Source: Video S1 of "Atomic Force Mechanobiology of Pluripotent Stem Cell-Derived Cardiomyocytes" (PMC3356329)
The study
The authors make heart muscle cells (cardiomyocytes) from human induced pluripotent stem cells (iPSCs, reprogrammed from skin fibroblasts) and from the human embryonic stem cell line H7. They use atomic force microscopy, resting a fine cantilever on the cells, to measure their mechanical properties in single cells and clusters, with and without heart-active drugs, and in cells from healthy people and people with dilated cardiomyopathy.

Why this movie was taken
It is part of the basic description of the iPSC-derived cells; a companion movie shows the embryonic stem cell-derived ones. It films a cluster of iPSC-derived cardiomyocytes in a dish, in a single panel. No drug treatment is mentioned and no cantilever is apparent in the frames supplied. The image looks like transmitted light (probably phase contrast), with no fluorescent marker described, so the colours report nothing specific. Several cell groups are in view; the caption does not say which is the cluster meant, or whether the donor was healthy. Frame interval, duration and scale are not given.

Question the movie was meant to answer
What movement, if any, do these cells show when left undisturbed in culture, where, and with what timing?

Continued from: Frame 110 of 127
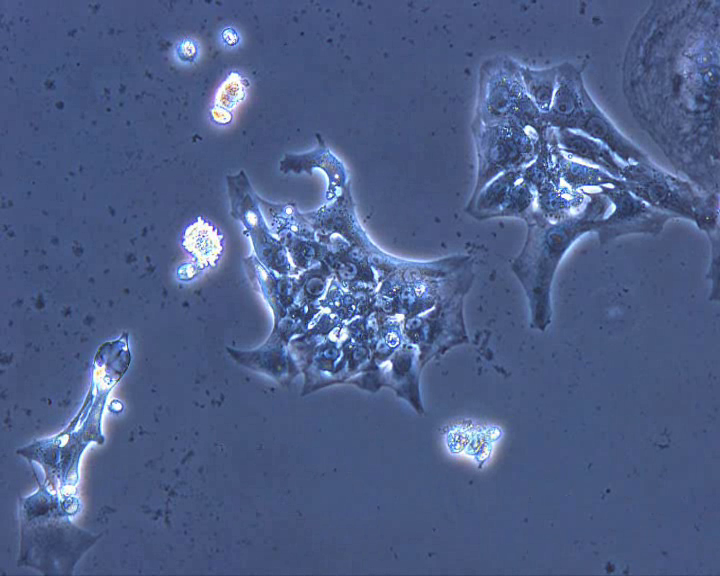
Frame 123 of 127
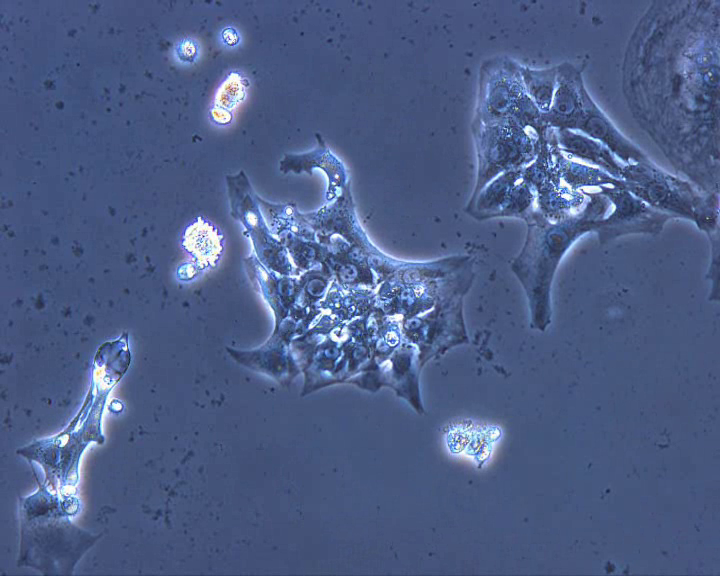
The cells in the middle of the central island have started a fourth beat, on time. They are in diastole through frame 120, just beginning to shorten at frame 121 and almost fully drawn in at frame 123. The large round nucleus left of centre and the bright round cell on the other side both move toward the core, the round cell narrowing by a few percent at most, and the curved edges are pulled in between fixed corners.

This cycle lasted about 33 frames, against about 32 and 34 for the two before, so the three cycles agree within the two-frame timing available. A steady drift to threshold, set in other cardiomyocytes by pacemaker currents and calcium cycling, would give such regularity. The same group shortens from the same resting layout, so the pacemaker and coupling probably remain intact.

Neighbouring islands do not join this beat either. The one beside the right-hand corner has rested about 75 frames or more since its single contraction, more than twice the central cycle, so it is either much slower or only occasionally active.

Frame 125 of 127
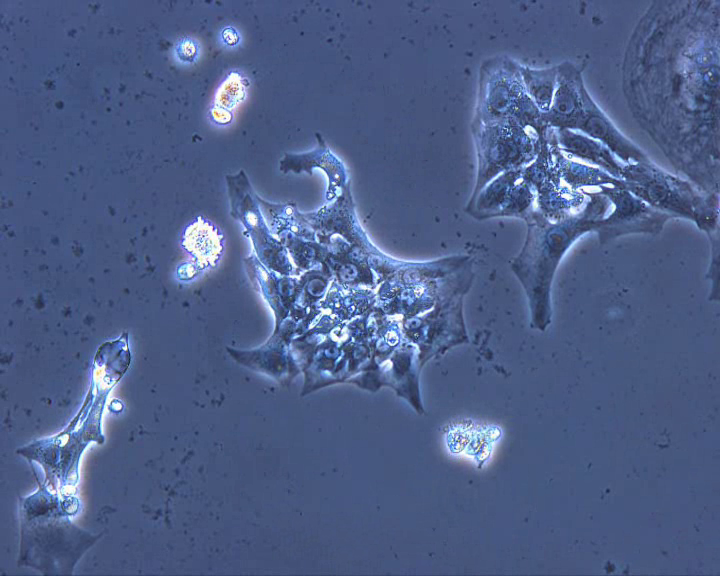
The cells in the middle of the central island are fully contracted in their fourth beat, with no relaxation yet. They shorten at most slightly further: the large round nucleus left of centre keeps its inward position, and the bright round cell on the other side stays drawn toward the core.

This hold matches the earlier beats, which stayed largely drawn in for about four frames after reaching full shortening, and the peak movement is the same. The cells therefore probably release a similar calcium load each time. Calcium probably remains high enough to keep cross-bridges cycling, with its removal by SERCA and the sodium-calcium exchanger not yet far enough along to let the cells lengthen, though calcium is not seen here.

The corner tips hold against the sustained pull while the curved edges stay drawn in, and neighbouring islands stay still.

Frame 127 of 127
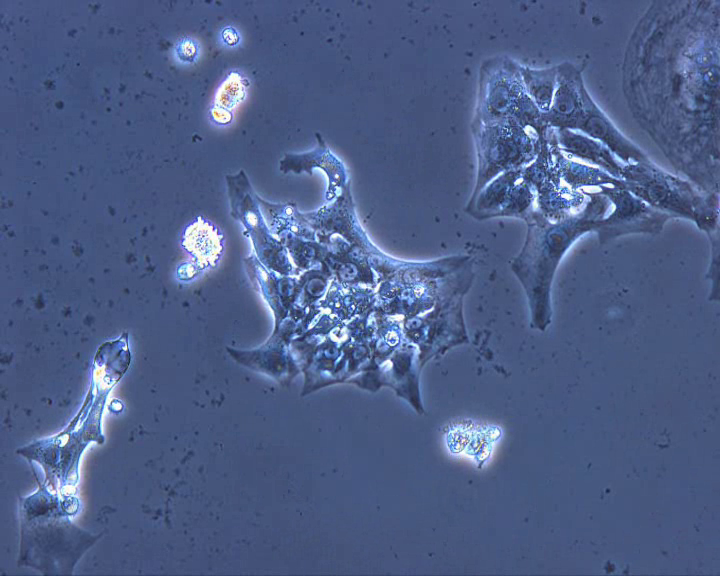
The cells in the middle of the central island begin to relax from their fourth beat as the movie ends. They stay fully drawn in through frame 126 and have given up about a third of their shortening at frame 127: the large round nucleus left of centre eases outward, and the bright round cell on the other side starts to slip back sideways. The start of relaxation, about six frames after the first visible shortening, matches the earlier beats, so there is no sign of a prolonged hold.

Overall, this undisturbed island beats spontaneously and nearly regularly, with onsets about 32 to 34 frames apart. Its coupled core shortens abruptly, holds for a few frames, relaxes unevenly with a brief sideways bulge in each of the three completed beats, and rests for about two thirds of the cycle. Its corner tips stay anchored while the curved edges between them give.

One neighbouring island contracted once, out of phase with it, and the remaining cell groups never visibly beat. The pacemaker cell and the rate in real time remain unknown.

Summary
These iPSC-derived cardiomyocytes form an anchored island whose core beats without applied stimulation. The core began to shorten four times, at about frames 22, 54, 88 and 121, so the cycles lasted about 32, 34 and 33 frames; most frames are shown twice, which limits timing to about two frames. Each beat reached full shortening within about two to four frames and held for a few. The first three were half relaxed near frames 28, 60 and 95 and essentially at rest by about 32, 65 and 98. The fourth had just begun to relax when the movie ended. A neighbouring island also contracted once, starting at frame 36, peaking at 38 to 40 and nearly relaxed by 45, while the central island was at rest.

In other cardiomyocytes, pacemaker currents and calcium cycling bring the membrane to threshold, released calcium lets myosin pull on actin, and SERCA and the sodium-calcium exchanger clear the calcium so the cells lengthen. Gap junctions probably recruit the core cells together here, though neither voltage nor calcium was seen. The corner tips stayed anchored, while the curved edges between them were drawn inward with each beat. The core returned to its resting layout after each of the three completed beats.

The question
The movie answers this partly. Undisturbed cells make discrete, recurring contractions. In the central island they occupy most of the interior, recur about every 33 frames with nearly constant size and spacing, and leave it at rest for about two thirds of each cycle. A second island, beside its right-hand corner, contracts once (frames 36 to 45) out of phase with it and then stays still through frame 127. The remaining cell groups show no resolvable beat.

The rate in real time, the distance shortened in micrometres and the force remain unknown, because frame interval and scale are not given. Four onsets cannot define rhythm variability, and the pacemaker cell cannot be located.

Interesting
First, two islands that almost touch do not beat together. The neighbour fired about 14 frames after the central island's first beat but did not follow the second or third, although a faint thread spans much of the gap. Independent pacing, with a slow or occasional rhythm in the neighbour, is the likelier reading. I am confident of the movement, less so of its cause. Calcium imaging of both islands with pacing of one, and connexin-43 staining of the gap, would test it.

Second, relaxation is uneven. In each of the three completed beats the flanks and the round cell right of the centre swung briefly sideways past their resting places while the core was still shortened along the other axis. Cells may relax at different times, or stretched tissue may simply recoil. The movement repeats clearly, the cause is a guess. Fast calcium imaging with sarcomere staining would separate these.

Third, the corner tips hold while the curved edges give, by roughly as much as a nucleus in the core moves. The pull is probably concentrated on a few strong adhesions. Traction force microscopy with focal adhesion staining would test this.

